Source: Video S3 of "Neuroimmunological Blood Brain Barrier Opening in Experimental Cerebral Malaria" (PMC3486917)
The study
The authors infect mice of several strains with different Plasmodium berghei or P. yoelii lines and compare disease signs, brain tissue and blood vessels. They use intravital confocal microscopy through a cover-slipped window in the skull of anaesthetised mice to watch small vessels of the cerebral cortex.

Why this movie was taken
It belongs to the part on how infected red blood cells behave in cortical vessels. A Swiss Webster mouse (strain taken from the text, not the caption) infected with P. berghei ANKA expressing GFP was imaged at the onset of severe neurological signs. Green: parasites inside red cells; small green bodies are early-stage, large ones late-stage. Red: vessel lumen, labelled with albumin-Texas Red. Blue: nuclei (Hoechst). Unlabelled blood cells exclude the red dye and look dark. The laser scans slowly, so fast-moving cells appear distorted into streaks. Single panel showing a capillary; printed clock 0 to 97.148 s, about 0.65 s per frame. No scale bar is visible.

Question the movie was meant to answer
How do infected red blood cells carrying parasites of different stages move through a brain capillary?

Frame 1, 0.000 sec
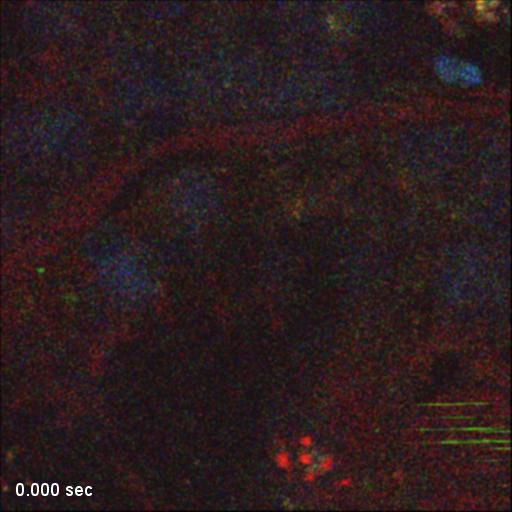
The system is a cortical capillary in a mouse entering severe malarial neurological disease. Its endothelial tube is normally so narrow that red cells pass in single file, folding to fit, separated by plasma. *P. berghei* changes that cargo as it grows to fill its host cell. Red cells holding mature parasites become abnormally stiff in *P. falciparum* (PMC6990122), and probably here too. *P. berghei* schizonts can adhere to endothelium, mostly in lung and fat, while how far they stick in brain is disputed (PMC2947991). The movie can show whether cells carrying small, early parasites and large, late ones pass freely, slow down or lodge here.

At the start the capillary is open to plasma. Albumin-Texas Red fills its curved lumen continuously, with no obvious plug and no clear GFP parasite along most of its length. Individual red cells are not resolved, perhaps because they move too fast for the scan. A compact nucleus beside the vessel probably belongs to an endothelial cell or pericyte. Elsewhere, parasitised cells are racing through what is probably a larger neighbouring vessel, since their GFP is drawn into long streaks within a broad plasma-labelled area. One small GFP body near one end of the capillary could be an early parasite, but its position in the lumen is uncertain. The clustered dye-rich granules are probably perivascular macrophages holding albumin.

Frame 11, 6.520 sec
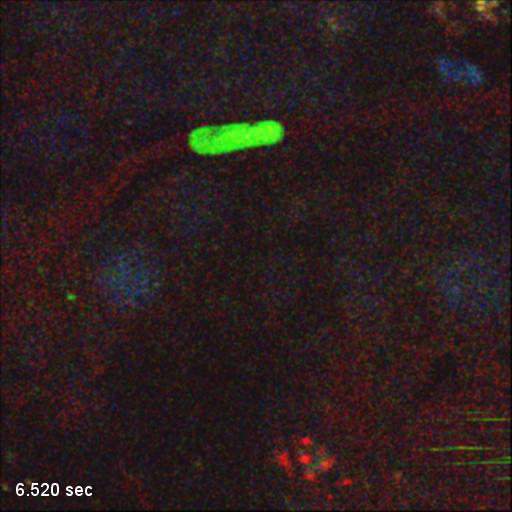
A red cell carrying a large, late-stage parasite has shot into the capillary and braked, and it now fills the tube's width. At 5.9 s its leading part was already at the capillary's far end from the compact nucleus; in the next 0.65 s its front covered about two and a half of the cell's present lengths, rounding the bend. That fixes the direction of flow here: from that upstream end toward the nucleus. GFP fills most of a rounded rod about three times longer than wide, so the parasite probably occupies nearly all of its host cell, and both have been moulded to the tube. A small GFP-poor patch could be the parasite's pigment-filled food vacuole.

Its outline is sharp, unlike the streaked parasites still racing through the neighbouring vessel, so it is probably moving much more slowly now, though scan distortion may exaggerate its length. One frame cannot show whether it has lodged, and two cells end to end remain possible.

Two small GFP bodies outside the clear capillary path brighten and fade in place. They are not being carried by flow, so they may be early parasites held elsewhere, or debris.

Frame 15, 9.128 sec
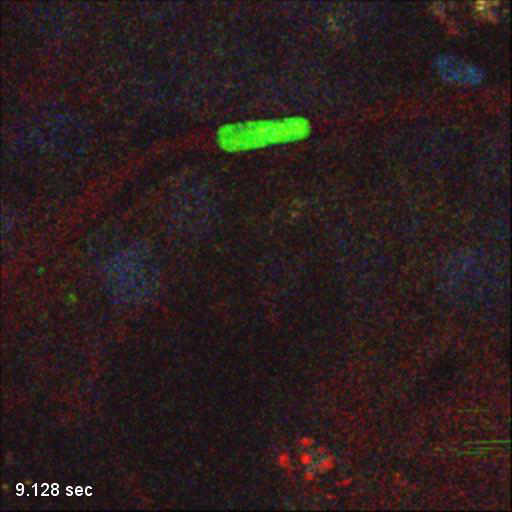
The late-stage cell has not lodged: it creeps along the capillary toward the stretch beside the compact nucleus, always in the same direction. In 2.6 s it advances only about a third of its own length, with smaller steps midway and larger ones at either end. Since that segment held only plasma 1.3 s before the cell was seen, it must have braked sharply on or after entry. Its length barely changes, so the rod shape is real moulding by the tube and not scan distortion, correcting my earlier caution. The GFP-poor patch stays near the trailing end, so the cell slides without tumbling.

Wall friction on a large, probably stiff cell could explain the crawl, as could brief adhesive contacts or a weak pressure drop along this branch; continuous dye on both sides cannot show plasma speed. Parasitised cells still streak through the neighbouring vessel, so the slowing is local. The two small GFP bodies stay put.

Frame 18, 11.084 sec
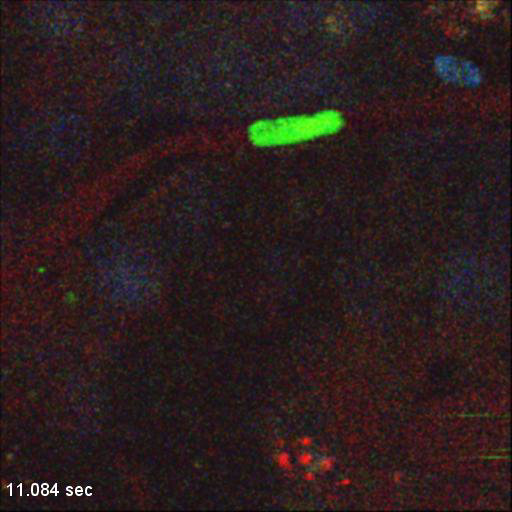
The late-stage cell keeps crawling past the endothelium without arresting. It again covers about a third of its length, now in 2.0 s instead of 2.6 s, so on average it has sped up slightly. Its pace stays uneven: the middle step is about half the first, and the last partly recovers. No step falls to zero, which argues against firm adhesion, though weak contacts that form and break, changing wall friction or fluctuating driving pressure could all give this rhythm.

The infected cell still yields a little to the tube. Its leading end tilts along the vessel's course, and a shallow dent sharpens on one side behind it, probably where the wall presses or the parasite bends. The GFP-poor patch remains on the same side near the rear, so the parasite is not visibly rolling about its long axis either.

Parasitised cells still streak through the neighbouring vessel, so the slowing remains local.

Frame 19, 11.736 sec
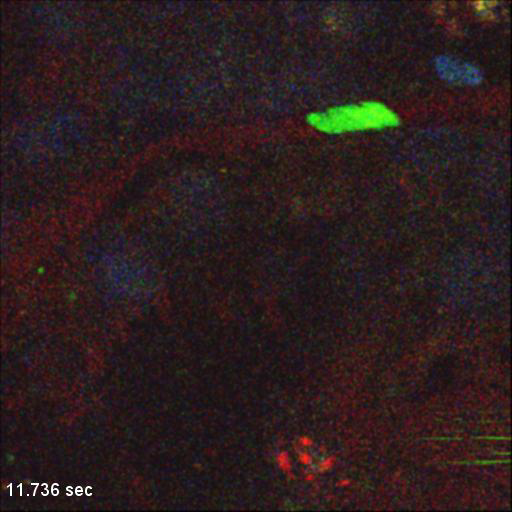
The late-stage cell has broken out of its crawl and surged down the capillary toward the compact nucleus. It advances about 0.6 of its own length in one 0.65 s frame, roughly five times its recent average pace, and dye-labelled plasma fills the stretch it vacated. Its ends now slant, with the later-scanned side shifted forward. This is probably scan shear rather than a true shape change, and that much shear suggests the cell was moving faster than its average over the interval when imaged, as in a sudden dash.

So the slow phase was a reversible restraint, which strengthens the case against firm adhesion. A steady weak pressure drop or constant wall friction alone no longer fits well. Weak contacts giving way, the cell clearing a tight spot, or a cell downstream moving off and restoring flow could each release it; the frames cannot separate these. The two small GFP bodies stay put, so they are not swept along with this surge.

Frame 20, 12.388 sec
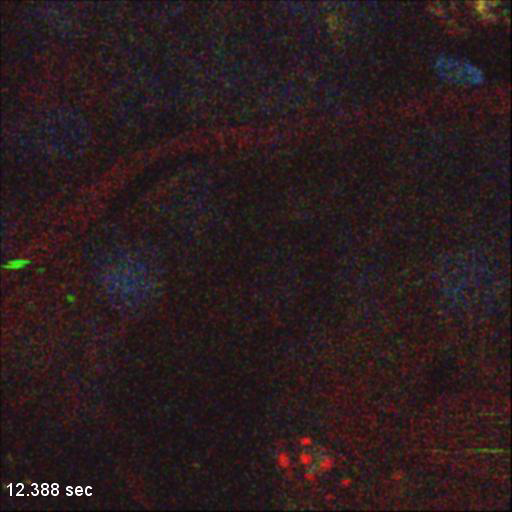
The late-stage cell has been carried out of the imaged stretch, past the compact nucleus, so its restraint in this capillary was temporary. To clear the field along this path, its trailing end had to travel more than two cell lengths in 0.65 s, at least three times the previous step. Leaving the focal plane is possible but less likely, since it was already surging that way. Albumin-labelled plasma now runs through the segment it occupied, with no visible plug or GFP fragment left behind. This acceleration fits release from a tight spot or weak contacts, or recovered flow through the branch, better than steady wall drag.

At the capillary's opposite, upstream end, a smaller parasite appears as a slanted, broken GFP streak, so its host cell is probably moving fast. One frame cannot show whether it is entering this capillary or passing through an adjoining vessel, and distortion makes its stage uncertain. The two small GFP bodies nearby remain in place.

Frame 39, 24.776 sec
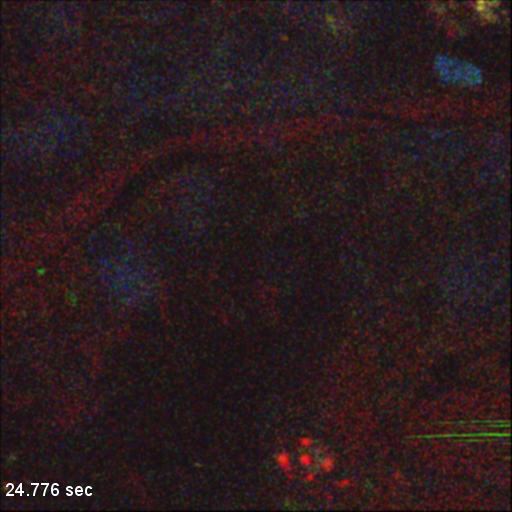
The capillary has returned to fast traffic, and parasitised cells now pass through it without being held. In these 12 s GFP-bearing cells are caught in its lumen several times, each in a single frame: a small one at the bend at 13.0 s, a small one upstream of the bend at 17.0 s, a longer split streak just past the bend at 17.6 s, and two thin streaks at once, past the bend and beside the compact nucleus, at 22.2 s. The streaks lean forward as the scan runs down them, as the late-stage cell did during its surge. Their slant means they would cross the visible branch in well under half a second, so each is probably a different cell.

Albumin-Texas Red still fills the lumen along the curve, so the late-stage cell left no lasting block. A thin, slanted dye-free gap now crosses the lumen near the compact nucleus, much like one further upstream about 10 s earlier. These are probably ordinary red cells drawn out by the slow scan, moving the same way. Flow is therefore brisk, which makes a persistently weak pressure drop a poorer explanation for the late-stage cell's crawl and favours something local to that cell or passing, such as tight fit or brief contacts.

The smaller parasite seen upstream at 12.4 s did not lodge; it probably joined this traffic. The two small GFP bodies stay in place, only flickering.

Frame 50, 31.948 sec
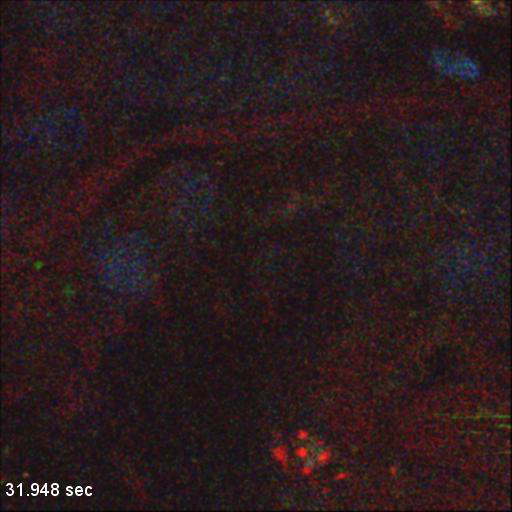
More parasitised red cells pass through the capillary in a quick run, all much faster than the late-stage cell. GFP streaks leave past the compact nucleus at 26.7 and 28.0 s, a small one lies upstream of the bend at 28.0 s, and at 30.0 s three bodies are spread along the lumen, the largest upstream and two faint. At 30.6 s a thin dash lies at the bend. Each is gone in the next frame, and albumin-labelled plasma fills the lumen again by 31.9 s. Small GFP signals could mean early parasites in more deformable host cells, but distortion leaves their stages uncertain: a cell moving up against the scan is flattened. Such steady rapid passage shows the branch readily carries infected cells, so the earlier crawl needed something that these cells lacked, such as bulk, stiffness or wall contacts, or else a passing restraint.

At 29.3 s the tissue shifts in focus: other nuclei appear abruptly while one small GFP body dims and its neighbour brightens. Their earlier flicker is therefore probably focal movement, and both remain held in place.

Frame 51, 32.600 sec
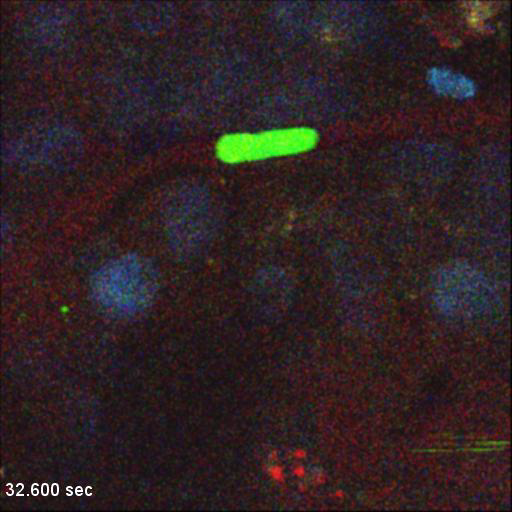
A second red cell filled by a large, late-stage parasite has entered the capillary, again moulded into a rod more than three times longer than wide. The lumen there held only plasma one frame earlier, and no part of the cell was yet in view upstream. If it came the same way as the first, it covered at least about three of its own lengths in 0.65 s. Yet its outline is now sharp, not streaked like the parasites in the neighbouring vessel, so it has slowed abruptly, and in nearly the same stretch just past the bend as the first one did. A repeat favours restraint linked to bulky late-stage cells, or to this part of the tube, over a chance fluctuation in flow, but the next positions must show whether it crawls or stops.

A shallow notch about a third of the way along could be a bend or wall pressure, or the join between two cells end to end. No clear GFP-poor patch is visible.

The tissue and focus shift together, moving nuclei and changing which small GFP body is bright. Focus alone is unlikely to explain the cell's appearance, because the lumen was already visible.

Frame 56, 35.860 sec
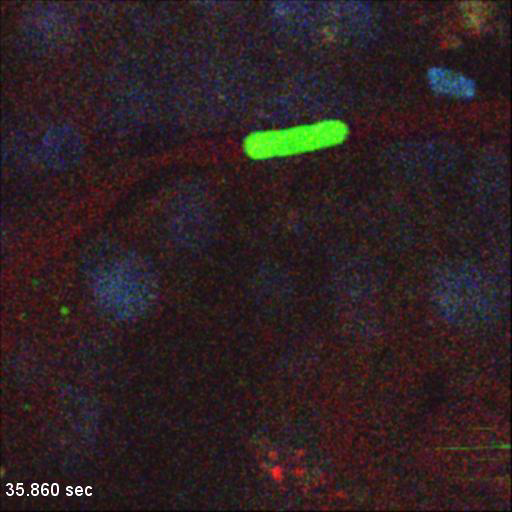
The second late-stage cell has not lodged; it creeps past the endothelium toward the compact nucleus, in the same direction as the first. It covers only a little over a quarter of its length in 3.3 s, slower than the first cell's average crawl. It nearly stalls after the first step, then each step grows, the last to about a tenth of its length. The neighbouring nucleus stays in place, so this is real transport.

Two bulky cells crawling through the same branch, while a cell with less GFP apparently passed quickly, strengthens the link between late-stage bulk or stiffness and restraint. The gradual speeding up suggests resistance easing or driving pressure rising, but weak adhesive contacts remain possible.

The notch travels with the cell and smooths as it advances, so it is probably a bend or surface dent rather than a fixed wall ridge pressing in. A join between two cells is not excluded. Parasitised cells still streak through the neighbouring vessel.

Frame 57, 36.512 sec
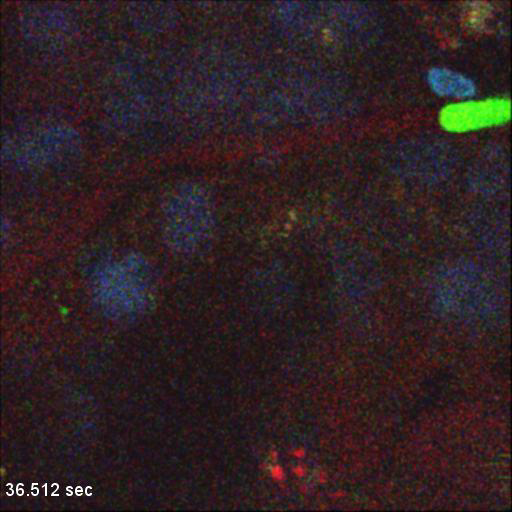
The second late-stage cell has abruptly escaped its crawl, as the first did, and now slides past the endothelium beside the compact nucleus. Its trailing end advances about 1.8 cell lengths in 0.65 s, nearly twenty times its previous step, and albumin-labelled plasma refills the lumen behind it. The nucleus has stayed in place, so the tissue did not carry it there.

It let go with its front almost exactly where the first cell's front had been on release, within about a tenth of a cell length. Two cells creeping through the same stretch and leaping from the same point suggest a fixed local restraint that gives way, such as a tight stretch being cleared or weak contacts with one patch of wall breaking. The gradual speeding up beforehand fits progressive yielding. A pressure change or a downstream obstruction clearing is not excluded, but would have to coincide with that point twice.

Unlike the first cell during its surge, this one has a rounded, unslanted rear. It had therefore probably slowed again when scanned: a hop and brake rather than a steady dash. Its front is out of view, so whether it is still advancing is unknown. Neither cell shows stable adhesion in this segment.

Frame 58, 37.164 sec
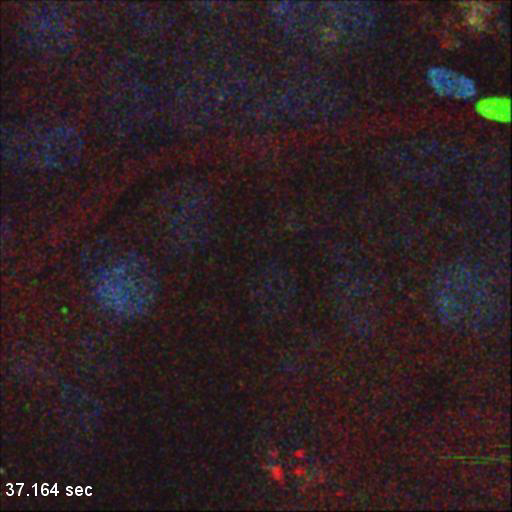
The second late-stage cell is still being carried past the compact nucleus, but its leap has given way to a slower slide. Its trailing end advances only about a third of a cell length in 0.65 s, roughly a fifth of the previous step yet still several times faster than the crawl. This supports the hop and brake inferred earlier. The first cell left the view without visibly slowing again, so renewed restraint is not inevitable here.

The blunt rear has become narrower and tapered, with its later-scanned side shifted forward. Scan shear from motion could contribute, but the infected cell may also be deforming as the tube or flow reshapes it. Albumin-labelled plasma refills the lumen behind it, so no block remains in view upstream. Braking after release fits repeated tight spots, weak contacts re-forming or fluctuating driving pressure; the front is hidden, so an obstacle ahead cannot be excluded. Parasitised cells still streak through the neighbouring vessel.

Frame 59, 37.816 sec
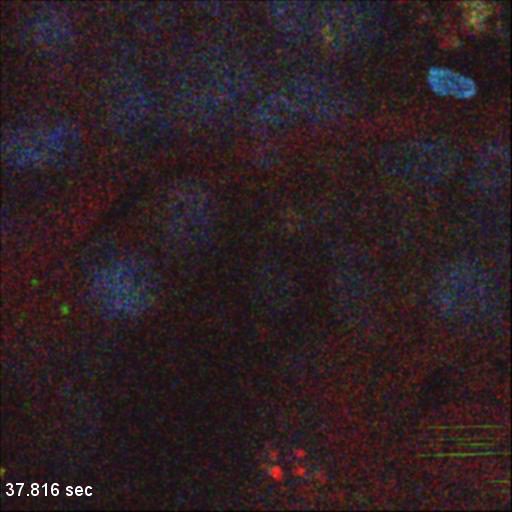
The second late-stage cell has now been carried out of view past the compact nucleus, so its renewed braking did not become arrest in this segment. Only about a third of a cell length was still visible, so its last slide, continued at much the same pace, would be enough to clear it. Another surge is possible but not needed. Loss of focus is unlikely to explain the disappearance, because the adjacent nucleus stays sharp and in place.

Both bulky cells took about 6 s from entering to leaving this stretch, creeping for most of it and then releasing. That repeat points to temporary resistance, from tight fit or weak contacts, rather than stable adhesion, though what happens downstream is hidden.

No GFP remains in the lumen. Albumin-labelled plasma has dimmed around the bend, while the rest of the lumen and the nearby nuclei keep their brightness. Loss of focus therefore explains it poorly; dye-excluding, unparasitised blood cells are probably rounding the bend as the branch is released. Parasitised cells still streak through the neighbouring vessel.

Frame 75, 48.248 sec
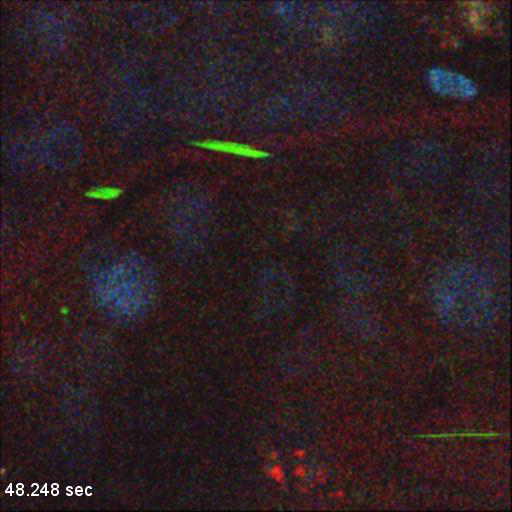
The capillary is now carrying parasitised cells in close succession, none of them held, and two are in the lumen at once, separated by dye-labelled plasma. GFP bodies are caught upstream at 40.4 s, as a broken zigzag past the bend at 41.1 s, as a thin dash at 44.3 s, upstream of the bend at 46.3 s, near the compact nucleus at 46.9 s, and as a large slanted body just short of that nucleus at 47.6 s. Each has gone by the next frame, so these are probably different cells in rapid passage; the large one is probably late-stage and crossed without crawling.

Of the two now present, the larger, just past the bend, also probably belongs to a late-stage cell. It slants across the vessel axis with its later-scanned side shifted toward the compact nucleus, as the first late-stage cell did during its surge. The slant is steep enough for it to cross the visible branch in about a quarter of a second. It lies in the stretch where the two rods crawled, so late-stage bulk alone does not guarantee restraint there.

The smaller body behind it lies close to where one appeared at 46.3 s, but nothing was there in the two frames between, so it is a new arrival. Distortion leaves its stage uncertain.

Albumin-labelled plasma refilled the bend by 38.5 s, so its brief dimming was a passing event and the second late-stage cell left no lasting block.

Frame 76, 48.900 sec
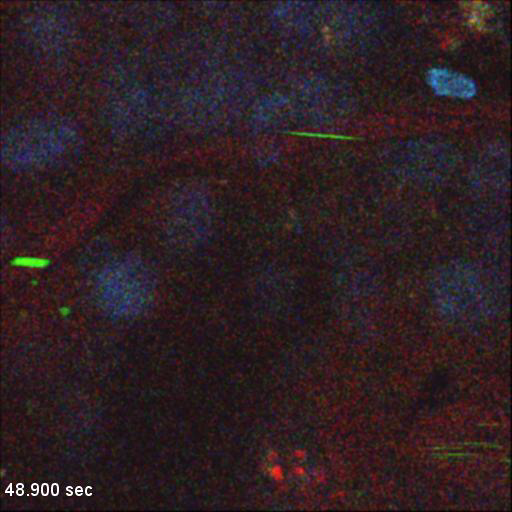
Parasitised cells are moving through the capillary in a brisk train, and the larger GFP-filled cell has passed without the crawl of the two earlier rods. Dye-labelled plasma fills its former position. At the speed its slant implied it would have left the visible branch within this frame, unless it braked. The smaller body behind it has also gone.

The thin GFP dash further along the lumen is therefore more probably another cell, or a grazing view of one, than the larger cell after a short advance. Its later-scanned side leans steeply toward the compact nucleus, so it is moving the usual way and fast enough to cross the branch in about a tenth of a second. Its thinness cannot reveal stage.

A blunt GFP body now sits at the upstream end. Given the flow direction, it is probably a newly arriving cell rather than the smaller one reversing. The fainter spot beside it is one of the two small GFP bodies that stay put outside the lumen.

Late-stage bulk alone therefore probably does not dictate crawling; stiffness, momentary fit, intermittent contacts or driving pressure may decide it.

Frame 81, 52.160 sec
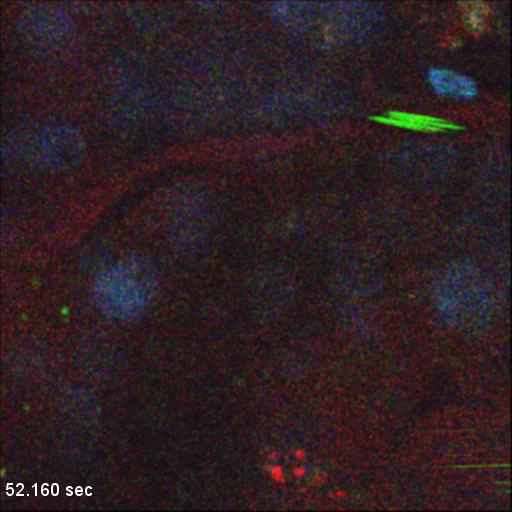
Another cell with a large GFP signal, probably late-stage, is sweeping through the stretch beside the compact nucleus. The lumen there held only albumin-labelled plasma 0.65 s earlier, when a small, broken GFP body lay toward the upstream end. If that was the same cell caught distorted, it crossed most of the visible branch in one frame; it could equally be a different one. Its GFP is split into parallel slants with the later-scanned side forward, so it is moving fast, unlike the sharp rods of the crawlers. Bulky infected cells are now repeatedly passing the stretch where the two rods were held, so the restraint is selective or intermittent.

A faint GFP dash lay in nearly the same place as the earlier one at 49.6 s, and only a faint spot at 50.2 s; nothing remained at 50.9 s. Both dashes slant too steeply for one cell to have stayed there while moving at that speed, so successive cells are likelier, though a small parasite briefly delayed and leaving focus is not excluded. The blunt upstream cell disappeared within 0.65 s without being caught in the branch, so it probably shot through. The faint spot beside it stays put, so it was not a flowing parasite.

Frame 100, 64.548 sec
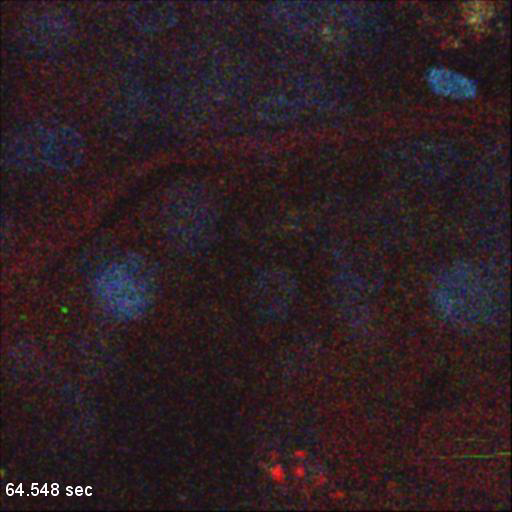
The capillary keeps clearing its parasitised cells, and none lodges or visibly crawls over these 12 s. The large cell beside the nucleus is gone by 52.8 s, so it did not arrest. GFP is then caught in the lumen about once every second: a large slanted body at 53.5 s, two streaks at 54.8 s, a smaller body upstream of the bend at 56.1 s, a dash at the upstream end at 58.0 s, a long spindle in mid-branch at 59.3 s, and thin dashes past the bend at 61.3 and 61.9 s. Most have gone by the next frame, so they are probably in fast passage; distortion leaves their stages uncertain.

One GFP-filled cell is leaving past the nucleus at 60.6 s. No GFP was visible in the lumen 0.65 s earlier, so if it came the usual way it crossed the whole branch in that time, against about 6 s for the two rods. Yet its rear is compact and unstreaked, so it had probably slowed there, near where the second rod braked. That hints at resistance just downstream, though its size is hidden. It has gone by 61.3 s.

Albumin-labelled plasma still fills the lumen, and a faint lengthwise dark band near the nucleus is probably unparasitised red cells. Restraint here is therefore intermittent.

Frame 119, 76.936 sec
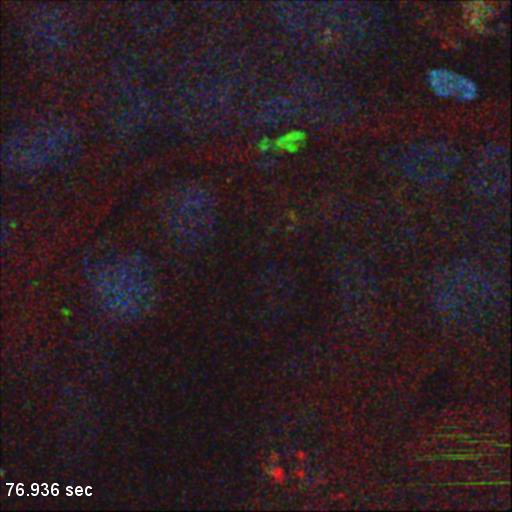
A third infected cell has been strongly restrained in the capillary and is now slowly working free, the longest hold-up so far. The lumen held no GFP at 64.5 s. By 65.2 s the cell was just past the bend, where both rods had first slowed, so it arrived fast and braked; it then advanced less than a fifth of its GFP length in 5 s. From there it speeds up, covering about 0.6 of that length in the last 2 s, always toward the compact nucleus.

It is not a bulky rod. Its GFP is lobed, a small trailing unit joined to a forked front, less than half a rod's length and about a third of its area, with a thin dye-free margin of host cell ahead. One cell with several parasites, a segmented late stage or two cells together would all fit. So a cell need not be filled by one large parasite to be held.

While it sits there no other GFP cell is seen in this lumen, which before was crossed about once a second, and dye-free gaps are scarce although albumin-labelled plasma fills it. Parasitised cells still streak through the neighbouring vessel as often as before. Cell traffic in the whole branch therefore falls with this one cell. It may be the plug, or a loss of driving pressure may slow both. Transient adhesion, poor fit or pressure remain possible.

A separate small GFP body, first seen at 65.2 s, wavers back and forth beside the upstream end, outside the lumen.

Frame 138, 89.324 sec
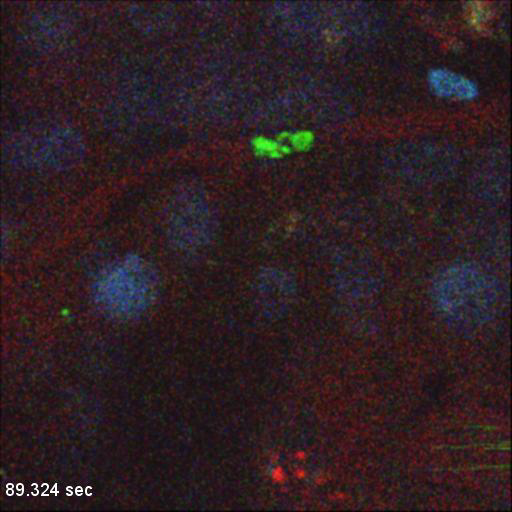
The third restrained cell has broken free, braked near the capillary's exit and left, and traffic has resumed behind it. It speeds up steadily to 80.2 s, then its trailing end jumps about four GFP lengths in 0.65 s. Its front at that moment was within about a quarter of a rod length of where both rods let go, which again favours a fixed feature of this stretch. Past the compact nucleus it slows once more, edging on for about 3 s before it has left view by 84.8 s; this strengthens the case for a second resistance just downstream, close to where earlier cells slowed.

No other infected cell is seen in the lumen until it has gone. Then a thin GFP dash crosses at 84.8 s, and a long, GFP-filled spindle, probably late-stage and moving, at 85.4 s; it is gone by 86.1 s. The prompt return supports the restrained cell, or whatever held it, having slowed the whole branch.

A fresh lobed GFP group first appears at 88.7 s in the same stretch just past the bend, again sharply outlined, so it too has braked after a fast entry. It has slid on by about three quarters of its length by 89.3 s, so it is slowed but not held. Its several bodies, some ring-like, are probably several parasites in one cell; a segmenting parasite or adjoining cells are possible.

